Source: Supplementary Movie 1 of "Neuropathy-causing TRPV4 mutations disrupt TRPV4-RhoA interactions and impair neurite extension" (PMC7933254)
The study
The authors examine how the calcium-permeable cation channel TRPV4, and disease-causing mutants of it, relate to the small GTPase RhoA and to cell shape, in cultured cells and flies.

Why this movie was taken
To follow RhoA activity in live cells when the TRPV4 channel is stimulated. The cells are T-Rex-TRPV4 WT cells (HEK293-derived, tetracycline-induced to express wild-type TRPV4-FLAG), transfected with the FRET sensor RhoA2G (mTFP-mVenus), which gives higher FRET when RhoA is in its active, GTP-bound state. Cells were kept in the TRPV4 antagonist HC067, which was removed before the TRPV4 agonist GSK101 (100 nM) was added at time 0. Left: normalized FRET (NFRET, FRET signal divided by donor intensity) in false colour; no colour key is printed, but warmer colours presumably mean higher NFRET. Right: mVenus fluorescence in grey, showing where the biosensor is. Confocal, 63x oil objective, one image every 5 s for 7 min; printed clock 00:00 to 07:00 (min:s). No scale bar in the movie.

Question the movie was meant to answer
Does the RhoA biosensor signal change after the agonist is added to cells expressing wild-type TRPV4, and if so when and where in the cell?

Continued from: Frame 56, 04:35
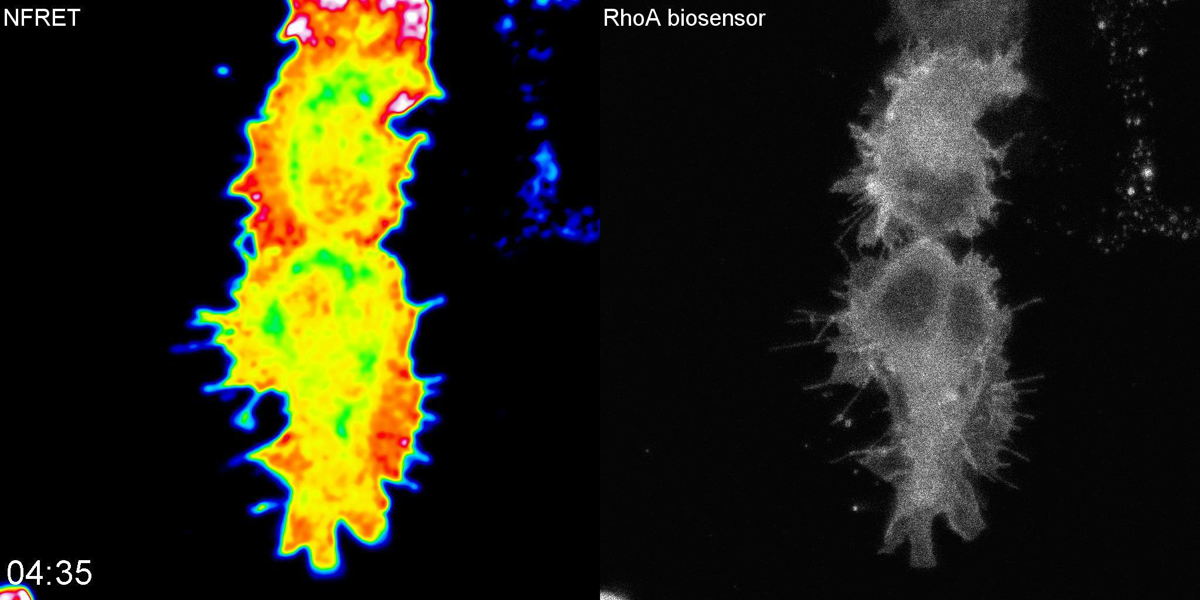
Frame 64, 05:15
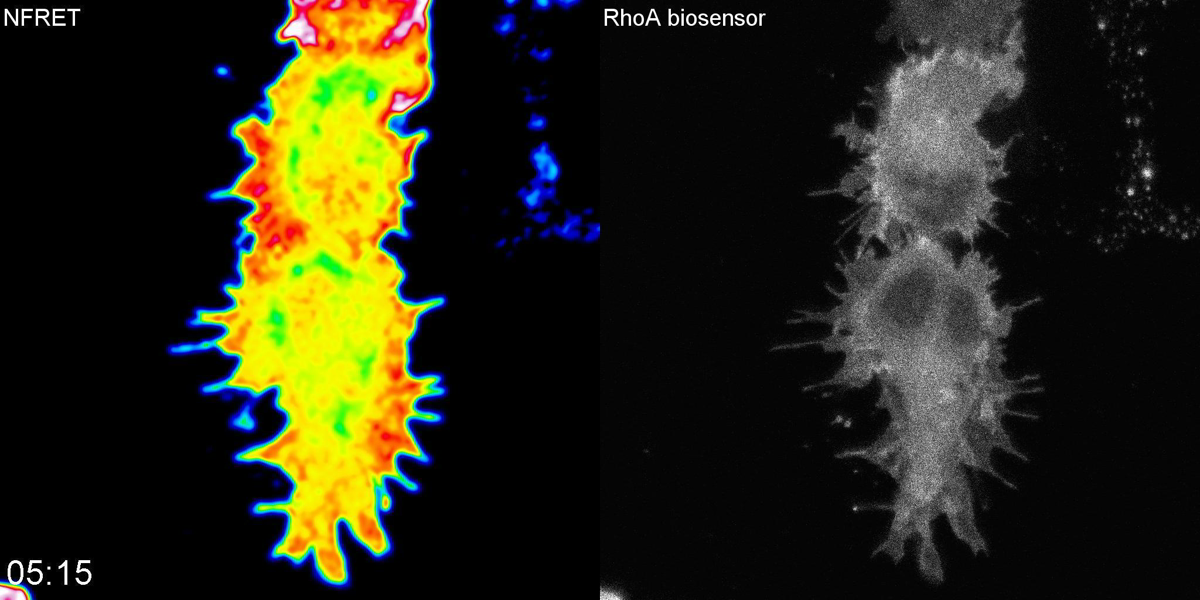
RhoA activity has peaked, at about 04:45 to 04:50, and now holds near a plateau while the cell edges are reshaped. The lower cell's NFRET stays almost level; the upper cell's begins to ease slightly, although its spiky side lamella remains high. The low zones persist with little further shrinkage.

The margins become scalloped without much further loss of spread area. In both cells the thin edge draws in between fine processes, while other parts bulge or extend. Along the lower cell's flank the process tips stay nearly in place as the sheet between them recedes, so many are probably retraction fibres held by adhesions. Such concave arcs fit actomyosin tension between anchored points, as RhoA–ROCK can generate, though weaker Rac-driven protrusion could also leave them. The basal lobes narrow into fingers and their notches deepen, while the middle one still lengthens.

The lower cell's high-NFRET flank band narrows and breaks up as its lamella is carved, so the peak is not held evenly there. The net shrinkage came during the RhoA rise, and contraction now seems balanced by local extension. Neither cell rounds up.

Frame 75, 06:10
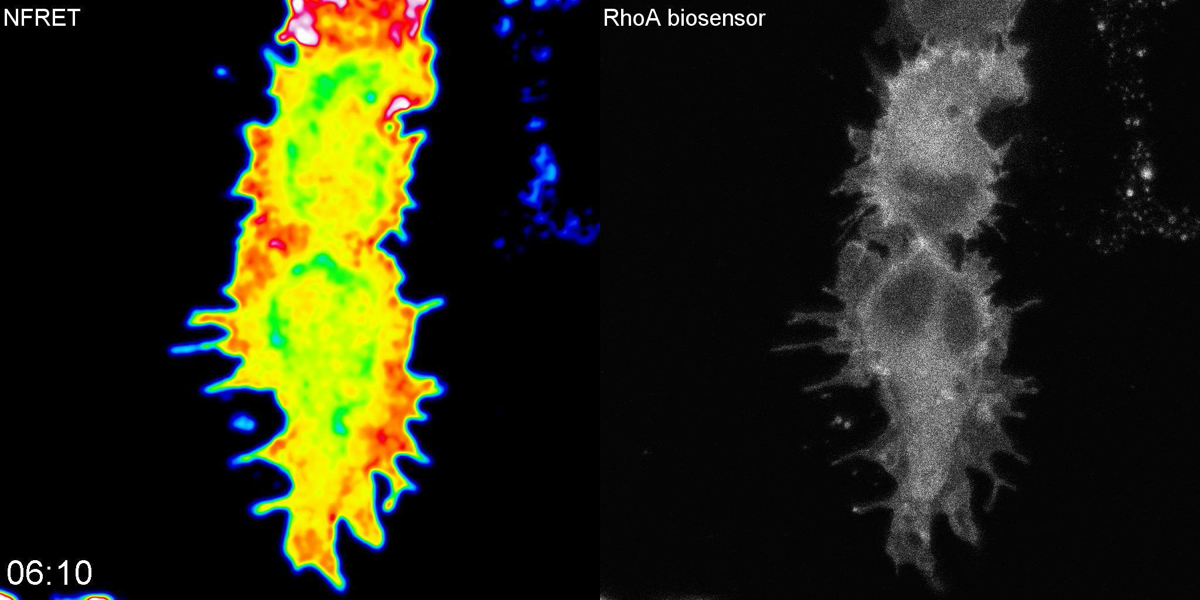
RhoA activity is now falling back in the cell bodies while staying high along the lower cell's margin. The lower cell's body slides to lower NFRET, and the low zones beside its probable nuclei deepen and lengthen, as does one along the upper cell's flank. The rise is therefore transient: GAPs are probably returning RhoA to GDP faster than GEFs reload it. Bleaching or drift of the whole field fits less well, because the faint third cell keeps its mVenus signal and its NFRET does not fall.

The upper cell's side lamella narrows further, loses its long process and cools, so high RhoA activity does not persist as that edge withdraws. Beside it, the lower cell pushes out a rounded lobe with a biosensor-rich rim at the cell border, probably a new ruffle, with raised NFRET and small hotspots where the cells meet. Membrane overlap could contribute there. The notch between two basal lobes also fills into one pointed front, while the third lobe stays separate. Protrusion is thus returning locally as RhoA activity declines, and neither cell rounds up.

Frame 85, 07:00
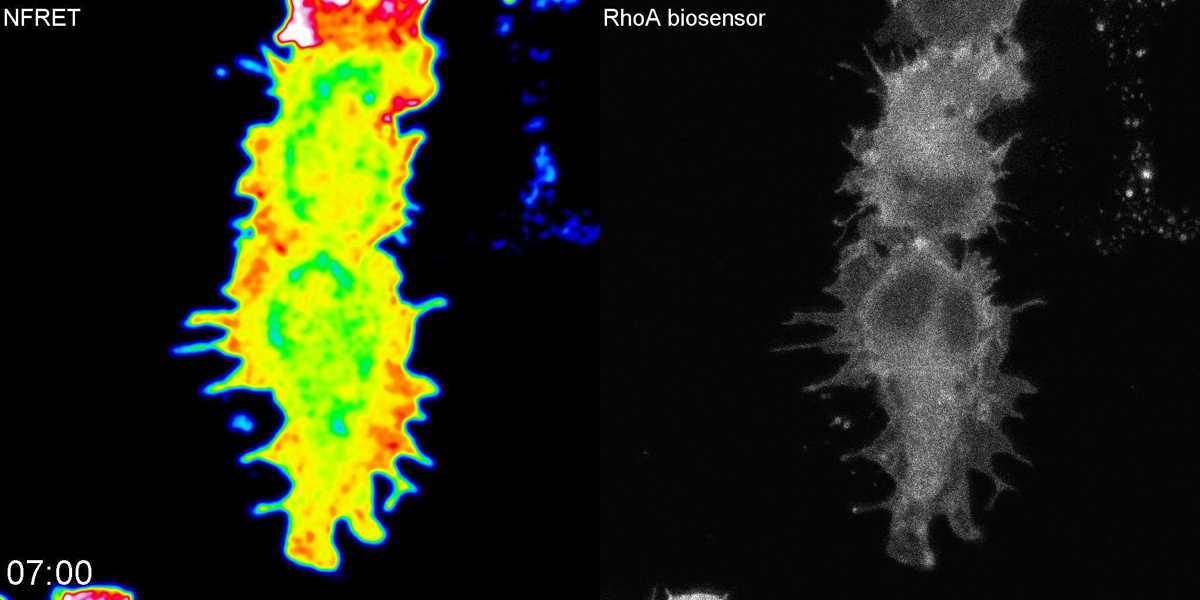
RhoA activity continues to fall, and the margins now follow the cell bodies. The low-NFRET zones lengthen and link into partial rings around the probable nuclei in both cells. The raised signal at their shared border fades, and the lower cell's flank band and basal front weaken. Mean NFRET is back near its starting level in both cells, as GAP-mediated return to RhoA-GDP would produce. The cells' mVenus signal dims a little as well, so some sensor bleaching or loss from focus may contribute, but the faint third cell shows neither dimming nor a falling ratio.

The lower cell's pointed basal tip pulls back into a blunt end by about 06:45 while its NFRET drops, so this withdrawal needs no local rise in RhoA-GTP. The upper cell extends fine processes at its far side, and another cell's high-NFRET margin advances further into view beyond the basal tip, so protrusion has not stopped.

Over seven minutes, these cells show a delayed, cell-wide and reversible NFRET rise, with a small loss of spread area during the rise and scalloping of the edges, but no rounding. Whether TRPV4 caused it cannot be settled from this movie without a control.

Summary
RhoA switches between an inactive GDP form and a GTP form that, in many cells, drives contraction through ROCK and actin assembly through formins. GSK101 opens TRPV4, and calcium entry could tilt this balance through GEFs; in fibroblasts, TRPV4 calcium signals reach RhoA through CaMKII and the GEF TEM4 (PMC11974816). At 00:00 the cells were spread, with NFRET high in thin margins and low around the probable nuclei. For three minutes RhoA activity did not rise and drifted slightly down, while edges turned over: one basal sheet withdrew by 01:50, a ring-like ruffle formed and flattened by 02:20, and a new basal sheet grew from 02:45. NFRET then rose in both cells, turning up in the upper cell just after 03:05 and in the lower about 20 s later, with half the gain made near 03:40 and 04:00 and a peak at about 04:45 to 04:50. Each cell lost about 4–5% of its spread area around its own rise, and its margins then scalloped. NFRET fell back, close to its starting level by 07:00. Neither main cell rounded up. Calcium, myosin and adhesions were not imaged here, so the links are inferred.

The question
Yes for the sensor; the cause is only supported. The signal rises once, about three to four minutes after agonist, and reverses. It rises throughout the cell: comparing 03:20 with 04:35, the low zones of the cell body gain at least as much as the margins, although the highest NFRET stays at the edge. Cytoplasm of matched mVenus brightness also gains NFRET, while the probable nuclei change little and the faint, partly visible third cell does not rise, which argues against thickness or field-wide drift. The paper's companion movies of GSK101-treated cells also show delayed rises, of varied size and speed, and in one the actin-labelled cell visibly contracts. In a companion movie of a TRPV4 mutant, one cell's calcium rises shortly before its NFRET, while a neighbour with a much smaller calcium rise shows no NFRET rise. None of these movies is an untreated, vehicle or antagonist control, and no colour key allows absolute values.

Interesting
First, as NFRET rises, the lower cell's cytosolic mVenus falls by about 17% in a minute (03:35–04:35) while its thin margins brighten and its total signal is almost unchanged. The third cell does not dim, so bleaching or a field-wide focus shift is unlikely. RhoA sensor may be leaving its cytosolic GDI-bound pool for membranes; in other systems Rho GTPases accumulate where they are activated (PMC12048676). Outward flow of cytoplasm is the main alternative. Confidence is moderate; a membrane marker, a volume marker and a GDI-binding mutant would test it.

Second, the two neighbours respond about 20 s apart, with similar curves, after minutes of silence. A threshold step, such as delayed channel opening after antagonist washout or a cell-by-cell calcium rise, would give this. Confidence is moderate in the timing and low in the cause; calcium and NFRET imaged together in many cells would test it.

Third, the net loss of area comes during the RhoA rise, first in the upper cell and then in the lower, whereas the lower cell was still spreading while its RhoA was low. The later scalloping adds little net loss, and the basal tip withdraws by 06:45 as NFRET drops. Contraction following RhoA is plausible, with some retraction independent of it. Confidence is moderate for the order; ROCK or myosin inhibition, with adhesion imaging, would test cause.

